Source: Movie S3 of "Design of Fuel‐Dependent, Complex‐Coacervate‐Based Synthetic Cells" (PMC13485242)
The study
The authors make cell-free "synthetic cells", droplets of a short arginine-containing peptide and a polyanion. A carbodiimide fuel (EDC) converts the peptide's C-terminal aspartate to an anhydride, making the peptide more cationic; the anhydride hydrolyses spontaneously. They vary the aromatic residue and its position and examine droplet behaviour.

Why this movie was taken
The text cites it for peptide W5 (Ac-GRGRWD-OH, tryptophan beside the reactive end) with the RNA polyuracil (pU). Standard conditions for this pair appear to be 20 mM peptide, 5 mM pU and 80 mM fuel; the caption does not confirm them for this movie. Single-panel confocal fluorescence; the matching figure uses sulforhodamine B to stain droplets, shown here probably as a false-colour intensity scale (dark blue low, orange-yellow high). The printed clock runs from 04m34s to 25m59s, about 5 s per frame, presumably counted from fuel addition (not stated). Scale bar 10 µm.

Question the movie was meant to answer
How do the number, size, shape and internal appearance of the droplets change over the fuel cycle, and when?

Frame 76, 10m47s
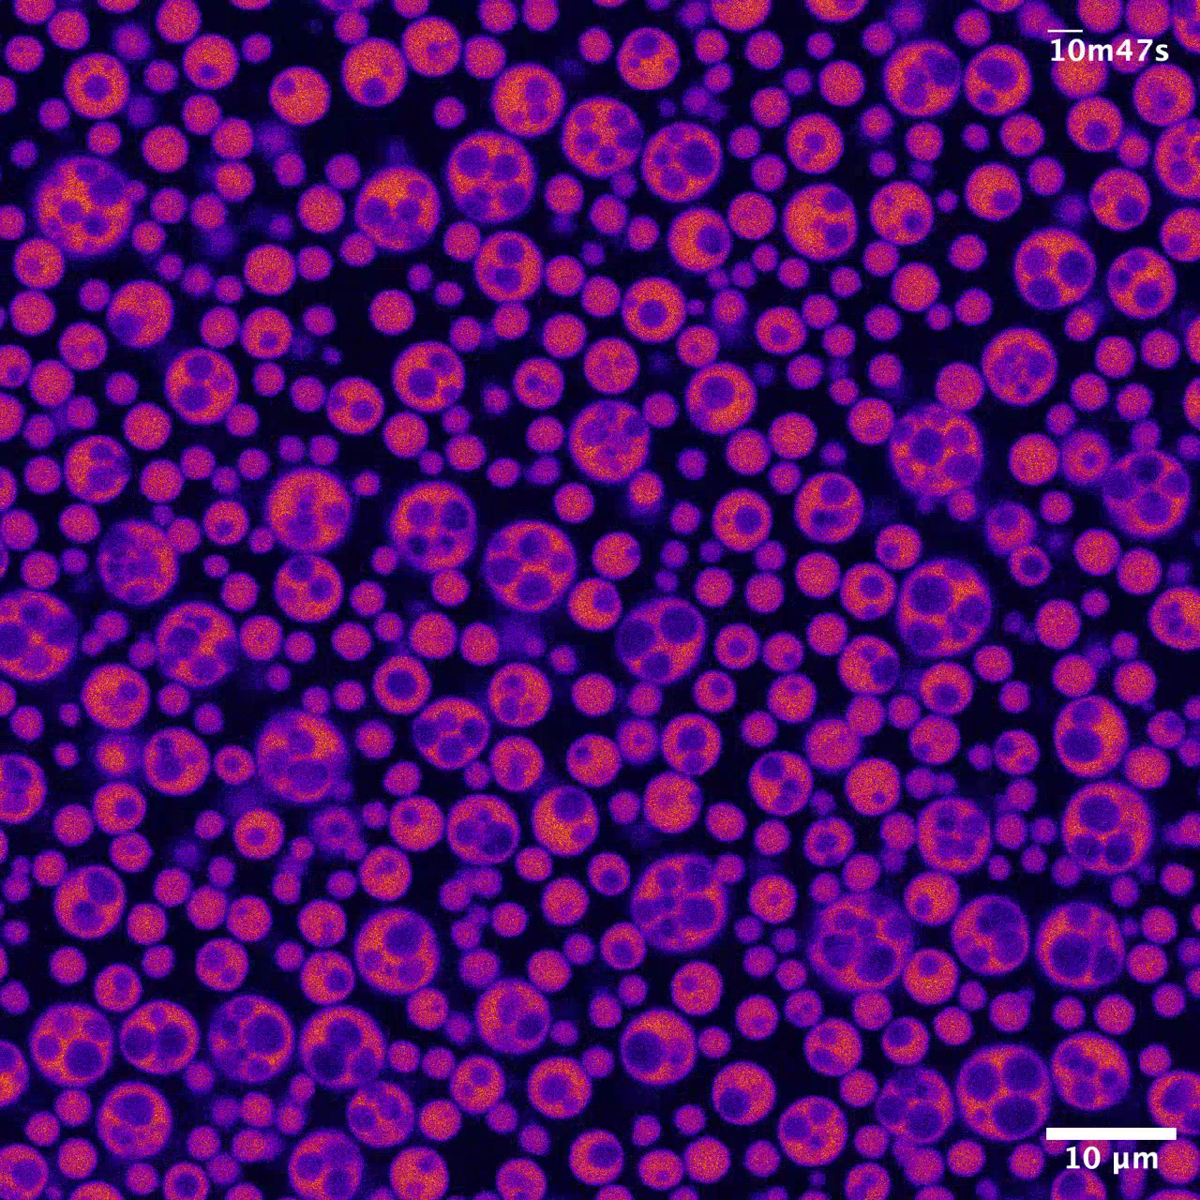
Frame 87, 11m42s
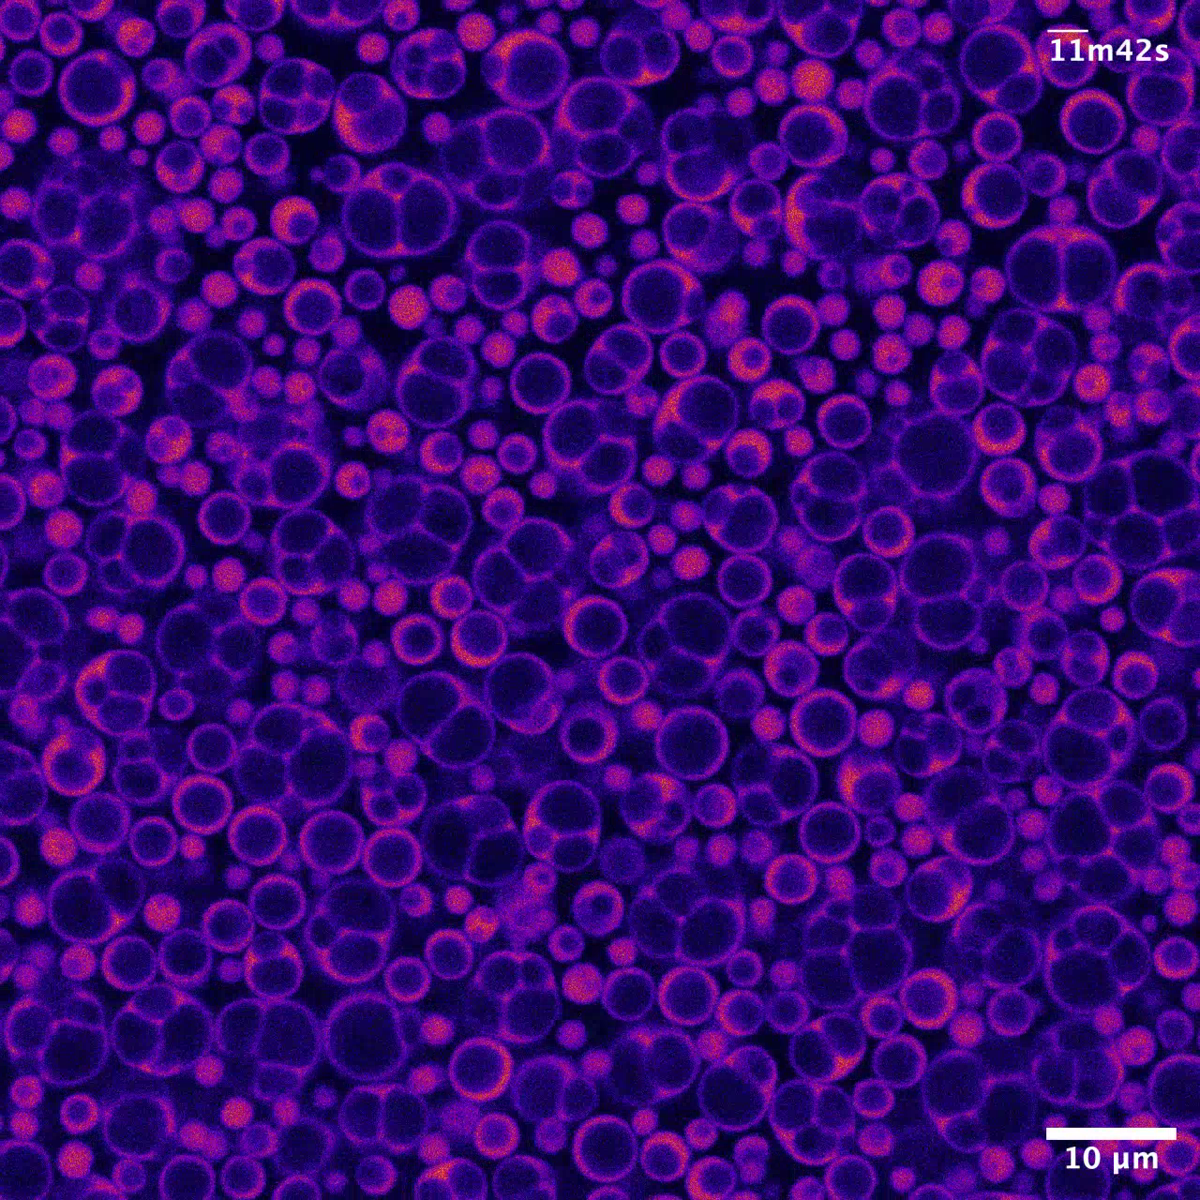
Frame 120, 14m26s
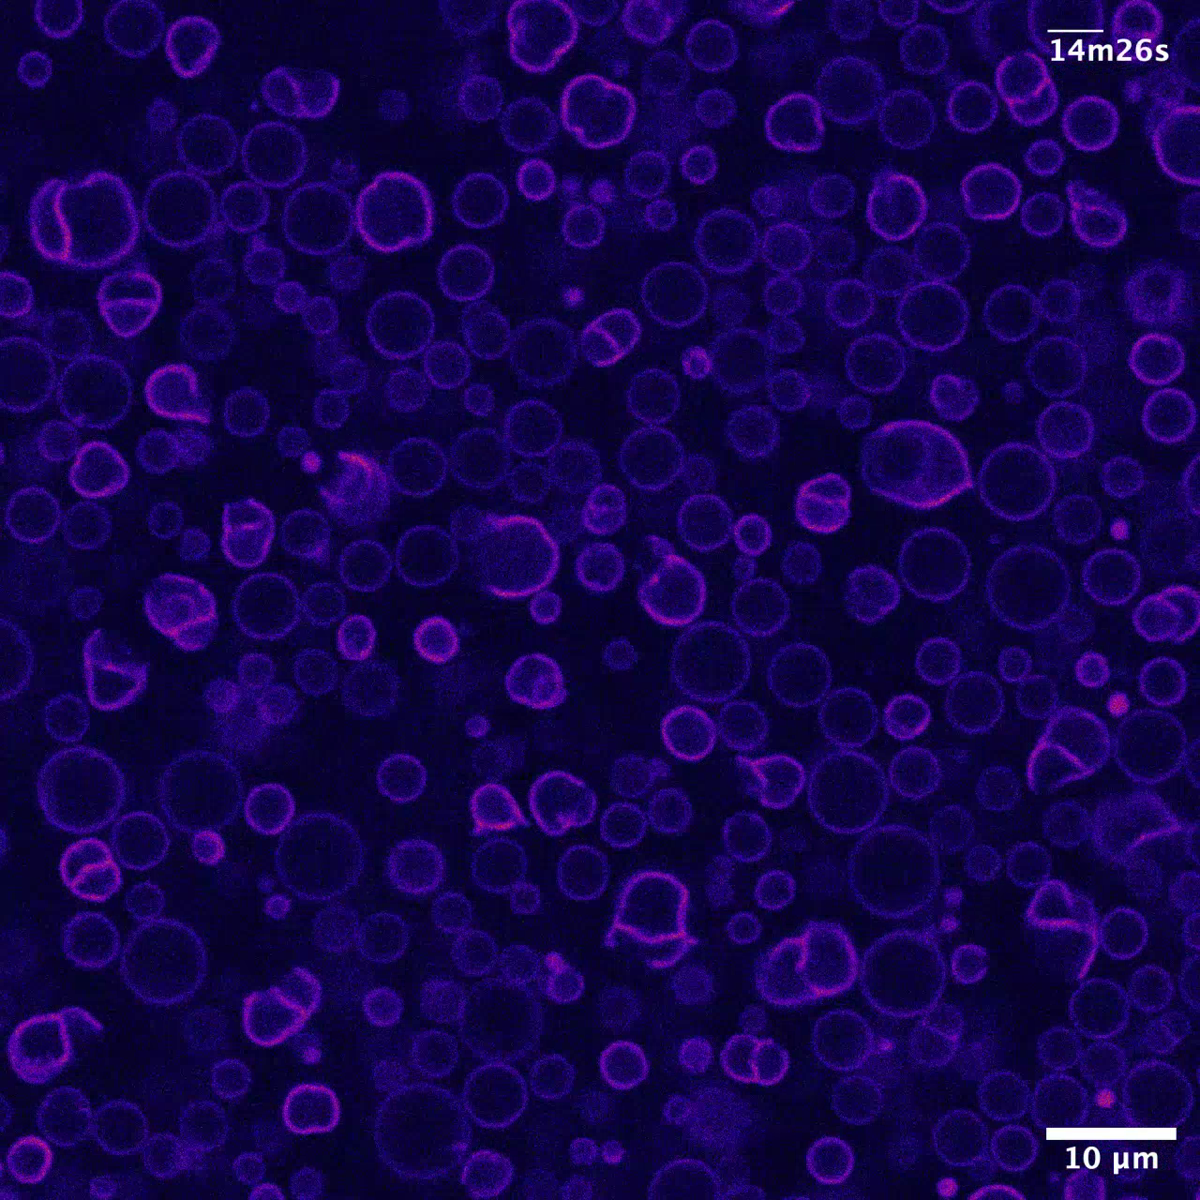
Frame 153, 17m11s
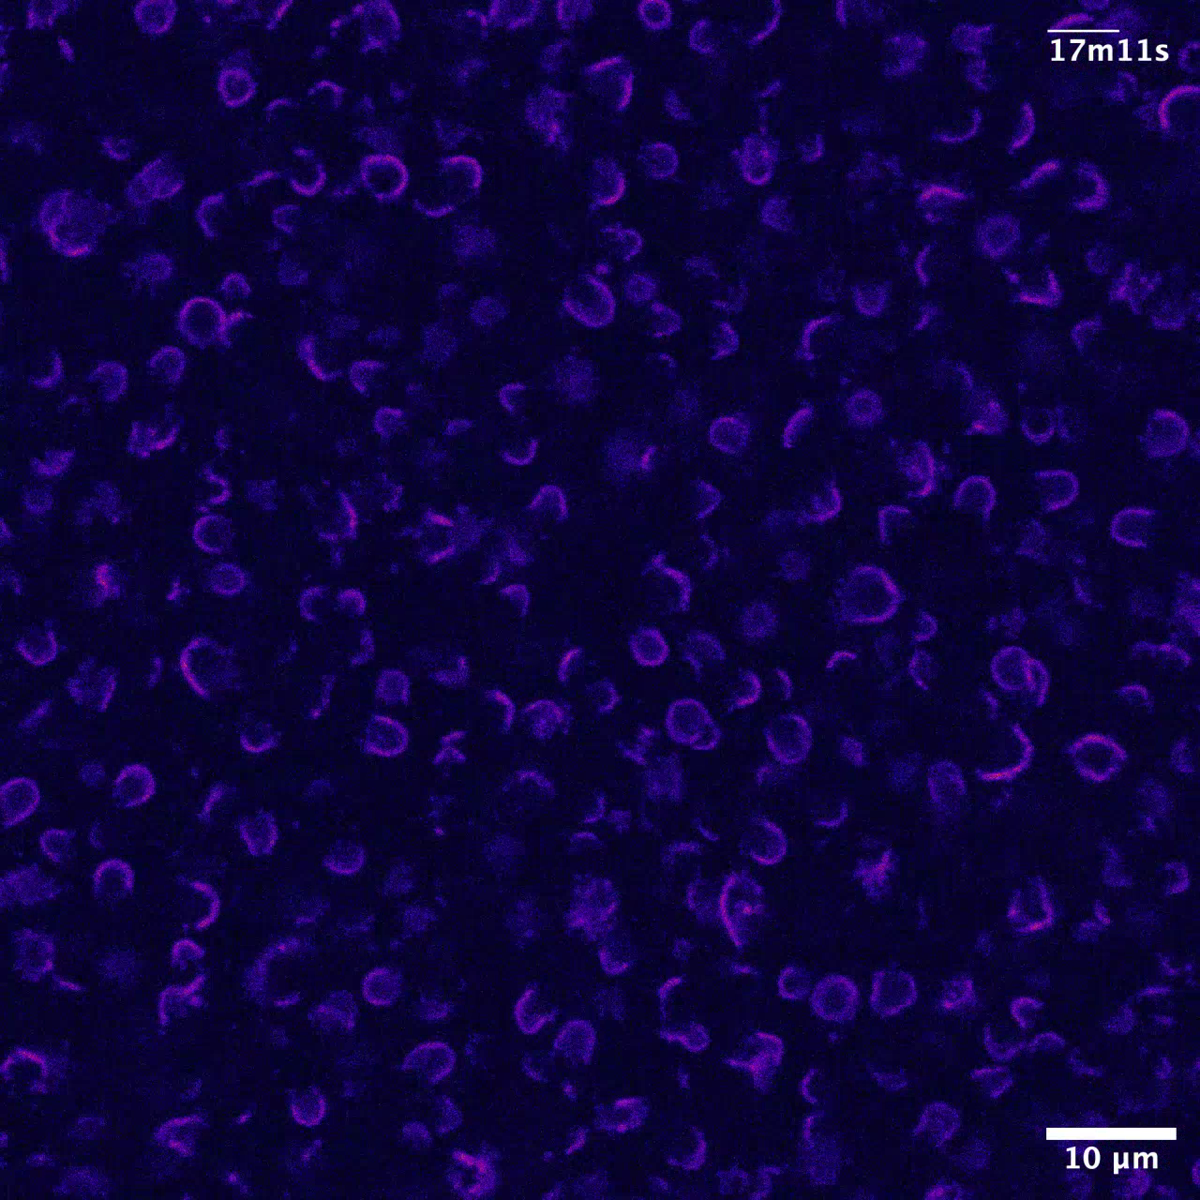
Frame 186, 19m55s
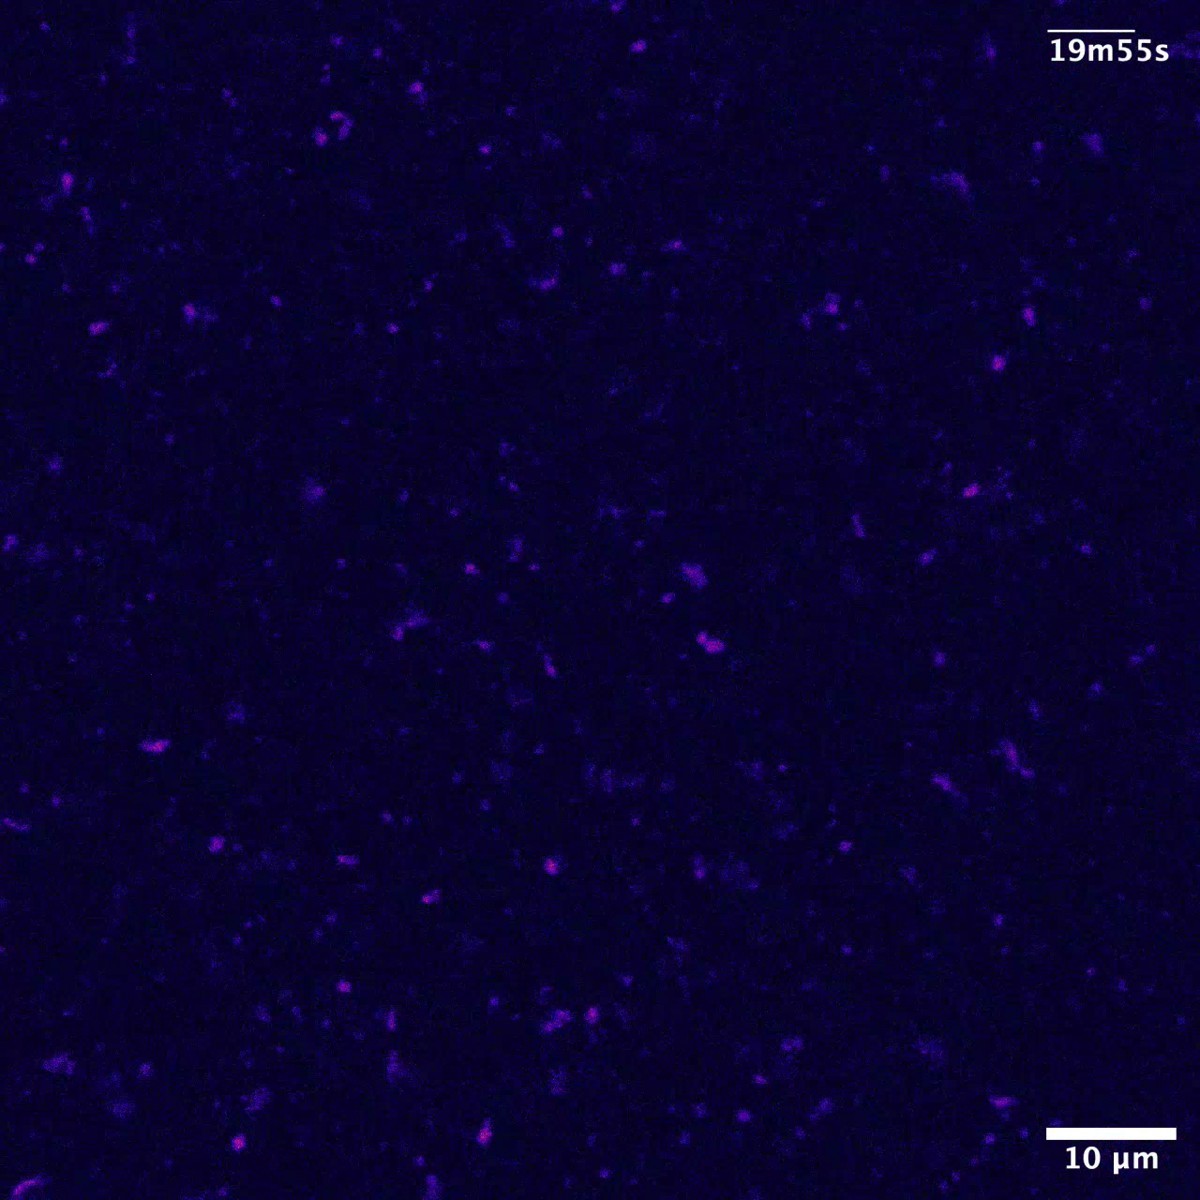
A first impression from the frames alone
A torn-looking internal partition hangs as a curved flap inside one shell for over 3 min without retracting or rounding. Seen: between about 13m42s and 17m21s a shell near the same slowly drifting position keeps a curved inner wall. At 14m16s and 14m26s this wall appears to end freely inside the lumen, and at 14m56s to 16m11s it is hooked or S-shaped. Known: a thin liquid partition with a free edge should be pulled back quickly by interfacial tension, and early droplets in this movie rounded within seconds. Inference: the late wall may resist flow, as a gel-like, very viscous or membrane-like film would. That would make it materially different from the early coacervate and would explain how cups and strips can exist at all. Identity is inferred from position in sampled frames. An oblique section through an intact partition could also look free-ended.

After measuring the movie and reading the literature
Some dying droplets' walls stay torn and hooked
As fuel runs out, 14 of 23 misshapen hollow peptide-RNA droplets followed in one movie kept a loose wall end or spur for about 30 seconds or more instead of rounding up, but the movie cannot show whether the wall has turned solid or is just a liquid with almost no surface tension.

The named object is real, but the claim made for it is too strong. Between 13m42s and 14m56s its inner wall only looks free: a dim bridge joins the tip to the far wall, brighter than every matched control in 14 of 15 frames, while the same test across an open mouth finds nothing. A free end is seen in the section only from 16m21s, and the hook then keeps its shape for about 35-50 s, not more than 3 min.

Neither z-stack nor FRAP exists for these movies, so whether edges are free in 3D and whether walls are solid is untested. What can be counted is persistence. I took misshapen bright-walled objects at 14m26s, tracked the first 24 passing a size cut, and excluded one under the clock. By eye 14 of 23 kept a wall end, tail, spur or opening edge for about 30 s or more; 9 did not, and one of the 14 later drew its tail in. Omitting three weak tracks leaves 11 of 20. The longest case, a curved tail, lasted about 2 min. Early mergers mostly round in one 5 s frame, though 35% were still elongated after it.

The contrast with liquid films is weaker than I first wrote. Five internal films, two in this movie and three in S2, vanish within a frame, but I noticed them because they vanished, and stubs or cusps lingered 10-20 s in two. A crumpled shell is already present at 13m07-13m42, overlapping a film disappearance in the same movie. There is thus no synchronous switch; crumpling differs between objects and may follow bursting and deflation (n=2, inference).

S2, the same pair, shows open cups by eye, one for about 40 s, without a full count. S1, with pSS, shows smooth rings to the end; since conditions also differ, RNA as the cause is inferred.

I judge it likely (0.7) that these walls relax much more slowly than early droplets, and about 0.4 that they are gel-like or very viscous; near-zero interfacial tension remains a serious rival.

Fig. 4B and the text already show and name non-uniform break-up into long-lived fragments, blamed on solid speckles of long pU; Fig. 3 and supplement Figs S3-S8 do not address wall relaxation. The nearest paper opened, PMC7560875, describes the same decay with protrusions and fragments, and DNA-arrested shells are known. What is left is a count of persistent wall edges in one movie: a new case of a known kind.

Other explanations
1. Very low interfacial tension near dissolution, wall still liquid: 0.35. For: binding weakens as anhydride is lost, and edges erode smoothly. Against: sharp kinks persist, and S1 shells stay round while dissolving, though S1 differs in polyanion and standard concentrations. Not excluded.
2. Oblique section of an intact partition: right for frames 111-126 of this object. Does not easily explain the 2 min tail or later hook, but out-of-plane continuation is untested.
3. Edges made by uneven dissolution rather than tearing: likely contributes, 0.6; compatible with slow walls.
4. Pinning to coated glass: 0.1. Objects drift and turn.
5. Identity switches: unlikely for the named object; possible for #8, #13, #18.
6. Laser step, bleaching or duplicated frames: not seen in the main movie window.

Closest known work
Nearest, PMC7560875 (Donau 2020, passages opened): peptide/poly-U active droplets vacuolate, lose roundness, form protrusions that pinch off, and leave fragments for tens of seconds. Same decay sequence. Left as new here: a count of wall ends or spurs lasting about 30 s or more (14 of 23), a tail of about 2 min, and the flap with a measurable dim bridge.
PMC13031873 (2026, passages opened): G-rich DNA gives kinetically trapped vacuolated droplets with a persistent shell and slower peptide by FRAP. Differs: needs added DNA.
PMC10582082 (Bergmann 2023, passages opened): pSS shells are liquid by FRAP and can collapse into a droplet when the vacuole is expelled; pU gave no stable shells.
PMC9828839 (2022, passages opened): the fuel cycle tunes liquidity; pU phase is liquid and shed pU shells fragment within seconds. Counts against arrested pU in general.
PMC13523708 (passages opened): ordinary vacuolated decay.
PMC10275875 and PMC9156751 (search abstracts only): popping vacuoles in DNA droplets; arrest of RNA condensates.

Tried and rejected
Rejected: a free flap for over 3 min (dim bridge). Withdrawn from my first draft: a change of the walls from liquid to arrested within about a minute; a check shows crumpled shells and a vanishing film at overlapping times. First bridge test was biased and replaced by a check. Automatic ring count failed in S2. Closed fractions in crowded main frames 108-120 are not used as a baseline. The 24-object set is the first 24 in image order (top to lower part of the field), not a random sample, and was scored by eye by one reader. Film disappearances were noticed by eye in two main-movie regions and S2, with no denominator. Summed RGB is a proxy for intensity.

